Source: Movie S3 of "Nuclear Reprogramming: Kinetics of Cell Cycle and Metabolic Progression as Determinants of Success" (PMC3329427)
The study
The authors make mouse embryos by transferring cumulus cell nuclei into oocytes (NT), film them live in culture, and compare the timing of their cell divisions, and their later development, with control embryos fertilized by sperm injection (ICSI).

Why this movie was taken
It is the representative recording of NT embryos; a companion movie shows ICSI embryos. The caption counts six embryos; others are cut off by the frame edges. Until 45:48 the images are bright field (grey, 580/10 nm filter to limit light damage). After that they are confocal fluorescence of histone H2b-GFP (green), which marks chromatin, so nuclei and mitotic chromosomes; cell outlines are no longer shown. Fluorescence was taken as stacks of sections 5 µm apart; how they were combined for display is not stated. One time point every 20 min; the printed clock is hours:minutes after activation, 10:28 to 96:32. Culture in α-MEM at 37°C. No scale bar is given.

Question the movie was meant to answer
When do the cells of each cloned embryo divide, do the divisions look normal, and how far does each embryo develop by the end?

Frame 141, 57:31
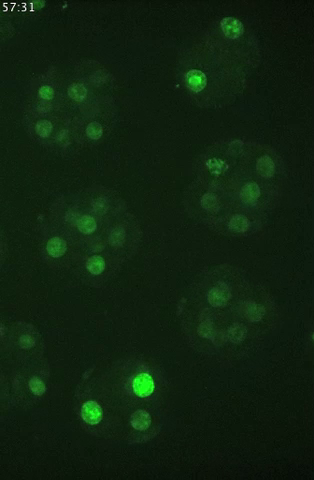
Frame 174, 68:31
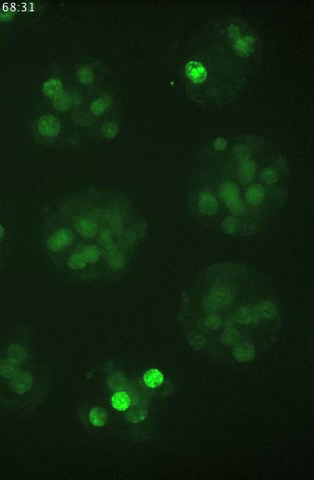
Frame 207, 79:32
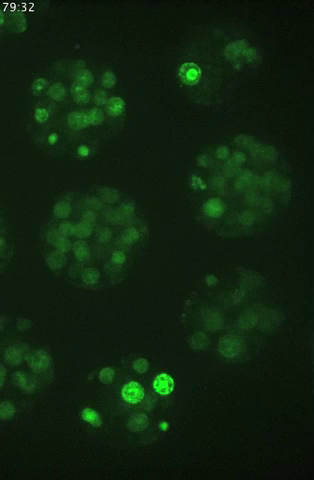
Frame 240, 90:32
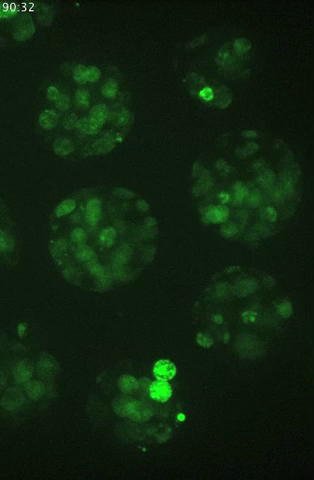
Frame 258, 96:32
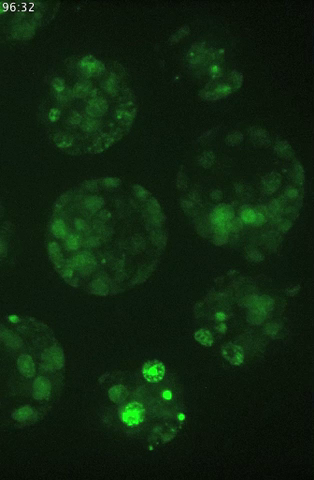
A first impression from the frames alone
A morula-stage cell holds condensed chromosomes for more than 8 h, then re-forms a single nucleus. Seen (notes 8-9): chromatin condensed at 77:11, was still compact at 85:32, and was one granular nucleus by 86:12. A neighbour did the same for over 3.5 h (75:31-79:32), while normal separations here take one or a few frames. Established: mitosis this long needs sustained CDK1 activity, usually through the spindle checkpoint, which is considered weak in early mouse embryos. Inference: these cloned cells can hold a strong checkpoint and then slip, creating tetraploid cells. Recovery after 8 h argues against simple pyknosis. Two such cells in one embryo suggest a shared defect in spindle or chromosomes.

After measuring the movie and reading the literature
Sister clone cells stall condensed, then form one nucleus
In one cloned mouse embryo, two cells that look like sisters condensed their chromatin for about 4 and 8.5 hours instead of the usual hour or so, and each then went back to a single nucleus, with no separation seen and no further division before filming stopped.

What cannot be tested comes first. The file has one chromatin label and no z-stacks, so mitotic state, checkpoint activity and ploidy are unknown, and the brightness test failed: cell B's signal rises from about 7,500 to 12,000 while it stays condensed.

What is seen is clear, in 2 cells of 1 embryo. Mouse trophectoderm mitosis takes about 50 min, and most condensed bodies in this movie last 1-4 frames. In the upper-left clone one nucleus condenses at 75:31, stays clumped about 4 h and is round at 79:32. A second is compact by 77:12, stays so in 26 successive frames to 85:32, then opens through intermediate sizes into one nucleus. The first reader's times are correct.

By eye, the two cells are sisters from a division at 69:31-70:51 with an off-plate fragment and scattered anaphase chromatin; the automatic back-track did not confirm this, as it jumped between the two nuclei. They condense about 5 and 6.7 h after that division, and neither divides again in the remaining 10-17 h. A shared lineage event is a natural reading of the "shared defect", but cause is inferred.

The best explanation is failed mitosis ending in one nucleus. The first cell supports it with a granular prophase-like nucleus, lobed clump and re-expansion. The second is weaker: it never shows a plate (aspect ratio at most 1.60, against 2.0-2.45 in three dividing neighbours), so reversible stress compaction in light-sensitive clones remains possible. Pyknosis is unlikely because the chromatin recovers; frozen frames are excluded; a set stacked along z is not.

Nothing here is shown to be special to clones. 0 of 3 other movies has a clear repeat. In S4 one cell condenses about 5 frames and gives one nucleus. In ICSI movie S2 one cell appears to hold prometaphase chromosomes about 12 frames and then seems to divide, though a second body nearby at frame 174 makes its identity uncertain.

The source paper scores errors at the third cleavage and suggests that clone checkpoints still halt the cycle there; I found no report of these cells in the text and Figs 1-2. Fig 3 and Figs S1-S2 stayed unopened. Slippage in 3 of 255 mouse divisions and drug-induced arrests up to 10 h are published. This is an undrugged instance of a known kind; the apparent sister pair is its only fresh element, and there is one.

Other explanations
1. Reversible non-mitotic compaction from stress or light (about 20% for B, about 10% for A): fits B's compact roundish shape and sudden collapse; against it, A's stages look mitotic and both re-form granular nuclei. Untested.
2. Hidden sister set above or below, or separation then re-fusion (about 8%): sections 5 µm apart, display method unstated; against it, no second body in the condensed frames or after. A set stacked along z cannot be excluded.
3. Identity swap (about 4%): a dim nucleus overlaps A at 202-206; against it, the bright bodies themselves pass through intermediate sizes (A 75-79 then about 130 px; B 58, 90, 113, 130, 141 px).
4. Pyknosis (under 5% for B): a terminal body in the lower embryo stays compact for 64 frames (195-258); B recovers. A's late shrinkage may be delayed death.
5. Repeated or frozen frames: excluded for the fluorescence frames (minimum mean difference 2.4); neighbours divide during B's arrest (frames 212-215).

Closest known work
PMC7618924 (opened), the nearest: live H2B imaging, mitotic slippage in 3 of 255 mouse trophectoderm divisions (presumed tetraploid) and 2 of 223 human; normal mouse mitosis about 50 min. Same outcome; differs in fertilized blastocysts, and in the passages read no hours-long hold or sister pair. PMC10965688 (opened): mouse zygotes/2-cell embryos in low nocodazole arrest up to 10 h, argued as a weak, slippage-like checkpoint; same duration, but drug-induced and earlier. PMC3123354 (opened): checkpoint needed for nocodazole arrest in one-cell mouse embryos. PMC6811537 (opened): tetraploid mouse blastomeres have longer mitosis and keep dividing; these two cells did not divide again. PMC3813513 (opened): abnormal segregation in cloned mouse embryos to the 8-cell stage; no prolonged arrest in passages read. PMC3329427: source. Left as new: the 8 h undrugged hold and the apparent sister pair after one bad division, 1 pair.

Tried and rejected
Automatic survey of compact bodies: most tracks last 1-4 frames and it recovers A (196-206) and B (200-225), but it mixes debris, heterochromatin spots and pyknotic bodies and breaks tracks, so it is not a duration distribution and gives no rate per embryo. S2 tracks 226-240 and 228-241 are small round debris-like spots; main 206-218 at (37,89) is a spot inside an interphase nucleus. Possible third case at the top of the same embryo, frames 212-222: a dim nucleus overlaps it, so a sister cannot be excluded; not counted. Automatic back-tracking of B failed. Integrated intensity rejected as a ploidy test. NT versus ICSI was not tested statistically. In S4 the second condensation (185-191) leaves a bright compact body at 192-196, so it is not counted as a recovery.

